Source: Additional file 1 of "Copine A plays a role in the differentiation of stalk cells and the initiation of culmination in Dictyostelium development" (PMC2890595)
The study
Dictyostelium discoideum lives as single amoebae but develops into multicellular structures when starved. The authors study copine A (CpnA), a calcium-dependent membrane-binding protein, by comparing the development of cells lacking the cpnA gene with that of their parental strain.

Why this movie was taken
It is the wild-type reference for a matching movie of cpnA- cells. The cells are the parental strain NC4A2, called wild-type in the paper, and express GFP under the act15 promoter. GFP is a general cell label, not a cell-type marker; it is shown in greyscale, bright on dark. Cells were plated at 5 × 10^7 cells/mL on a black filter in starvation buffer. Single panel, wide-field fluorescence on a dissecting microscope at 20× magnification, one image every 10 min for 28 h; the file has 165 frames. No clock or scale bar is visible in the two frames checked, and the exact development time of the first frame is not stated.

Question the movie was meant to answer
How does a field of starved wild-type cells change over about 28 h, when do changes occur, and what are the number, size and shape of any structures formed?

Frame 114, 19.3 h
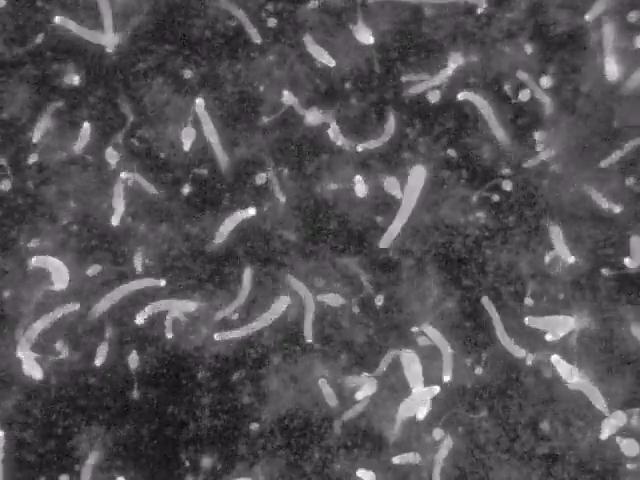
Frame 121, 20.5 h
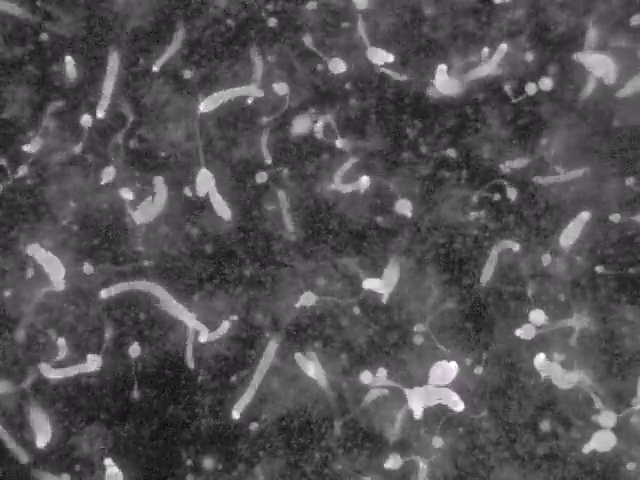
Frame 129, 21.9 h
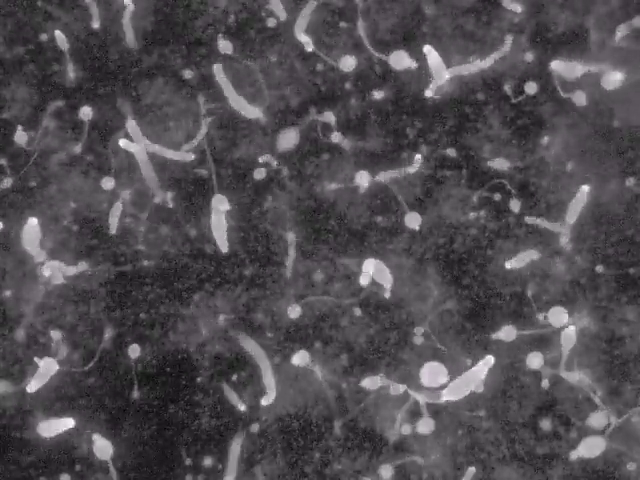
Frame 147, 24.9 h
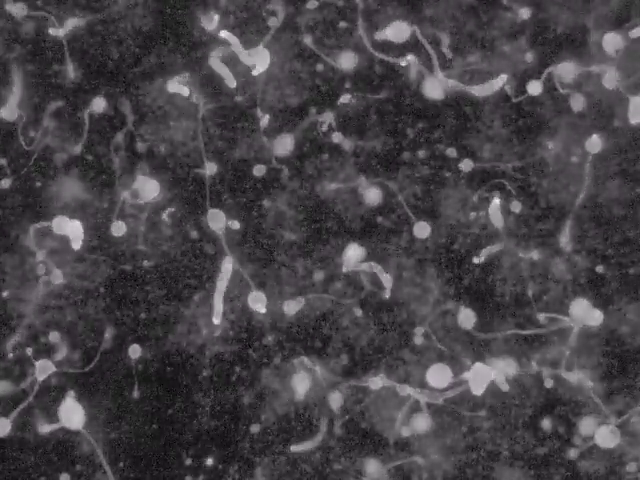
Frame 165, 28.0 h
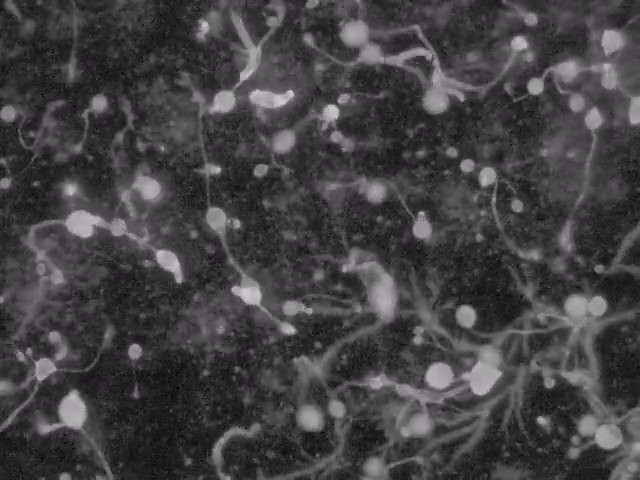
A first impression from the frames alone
A small slug disappears beside a mature head, which then gains a knob. Frames: a small slug roams below this head from 24.8 h, and at 27.1 h its bright end lies close to it. At 28.0 h the slug is no longer seen, while the head, round and nearly unchanged since about 22 h, has a pointed or knobbed outline. Inference: the slug may have climbed onto and joined a finished fruiting body. Fusion that late would add unsporulated cells to a spore mass, which is relevant to cooperation and cheating. Overlap, or a new tip on the head, would look similar.

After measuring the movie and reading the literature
A late slug reaches a finished-looking head
In one case, a small crawling slime-mould slug reached a fruiting-body head that had been round and tipless for about five hours and was last seen as a bright-tipped knob beside or on it; whether it was attached is uncertain and fusion was not shown.

The tests that would show attachment or fusion (depth, two colours, spores, later frames) cannot be run on this movie. What follows is one well-seen event with an unresolved ending.

Starved Dictyostelium amoebae gather, crawl as slugs, and turn into fruiting bodies: a head of spores on a dead stalk. This wild-type field is out of step, so some slugs still crawl when neighbours have fruited.

The first reader saw a small slug vanish beside an old head that then had a knob. Stepping through frames confirms this. The head loses its tip by 22.0 h and then stays round and almost still. The slug is separate until frame 160. At 161 it lies along the head, at 162 part is hidden, at 163 its bright tip appears on the far side, at 164 the tip is hooked, and at 165, the last frame, an upright knob and a faint remnant are left. The knob is the slug's own front end, not a new tip.

Had the slug's cells entered the head, it should swell or brighten. Its uncovered edges and brightness barely change. The summed light drops to about 70%, but this says little: a free slug that rears up loses 44% of its light and then recovers. The slug may be perched on the head, wrapped around it, or merely rearing up behind it.

I followed three slug meetings with round heads. In two no departure was seen: this one, and a slug that shortens into the head at x 292, y 308, where a knob later appears. That second case is uncertain, because its final size is within its earlier range and its light falls back to about that of the head alone. In the third the slug left. Fusion was shown in none. Nine of nine other stable heads did not grow comparably (0.84-1.08x against 1.39x). The mutant movie is no control, because its cells do not finish fruiting bodies.

The passages read and Figure 2 do not contain the event; the figure's last wild-type panel is at 24:10. The nearest paper opened, PMC4627915, concerns chimeric slugs mixed at aggregation. Nothing was found on slugs stopping at finished heads, but the search was limited.

Next: follow such meetings for several more hours in depth with differently coloured slugs and heads, and look for late arrivals among the spores.

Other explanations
1. The slug passes under or behind the head, or rears up beside it, without attaching: about 30%. For: the head outline stays sharp, its disc is unchanged, and the tail blurs out of focus. Rearing alone can remove light: a free slug at x 409, y 168 fell from 562 px, 39.8k (frame 130) to 262 px, 22.3k (frame 132), then recovered. The focal loss of light is therefore no sign of merging. Against: it stays 5 frames while shortening. The movie stops too soon.
2. Fusion, with slug cells entering the spore mass: about 7%. For: the separate outline shrinks; at the left edge a large slug joins another head with total light roughly kept (frames 156-161). Against: no enlargement or brightening of the focal disc and a distinct knob; in the similar case flux falls from 33.4k (137) to 16.3k (143), about the head alone. The left-edge head was still an active chain, so it is a weak guide.
3. New tip from the head: under 2%. Frames 163-164 show the slug's front end becoming the knob; 9 of 9 other stable heads do not grow.
4. Compression or splice artefact: under 2%.

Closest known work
Nearest opened: PMC4627915 (by keyword), on migration of chimeric D. discoideum slugs. Same: the slug stage as a place where cells of different groups compete. Differs: mixing happens at aggregation, and no slug meeting a finished head appears in the passages returned.
PMC2586364 (opened by keyword): strains partly exclude one another during aggregation. Differs: early mixing; the keywords returned only reference lists.
Not opened, abstracts only: PMC7081983 and PMC4184345 (loner cells that do not join), PMC10985001 (refed cells in development).
General knowledge, not tested here: slugs and mounds can merge with each other.
Left as possibly new: a late slug stopping at a head several hours after that head lost its tip. Seven searches (19, 20, 26-28, 30, 31) plus one on tip contact (29) returned no such report, but they match titles and abstracts only and miss much older work.

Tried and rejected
Fixed-circle light measurement was disturbed by the nearby slug and drifting background. Light conservation as a fusion test was tried and fails as a test: a free slug that rears up loses 44% of its light without merging, and thick bodies shade one another. In the crossing case the overlapping outline carries about 69k (frame 122) and the separated bodies 39.8k + 29.2k (frame 130), though extra objects share that outline. A merged-volume calculation used widths of 7.5-9 px, but area divided by length gives 6.3-6.7 px, so its 1.43-1.53x prediction is not used. The joinings at x 255, y 295 and at the left edge were not counted, because those heads were still active. The top-right group was too crowded to assign identities.

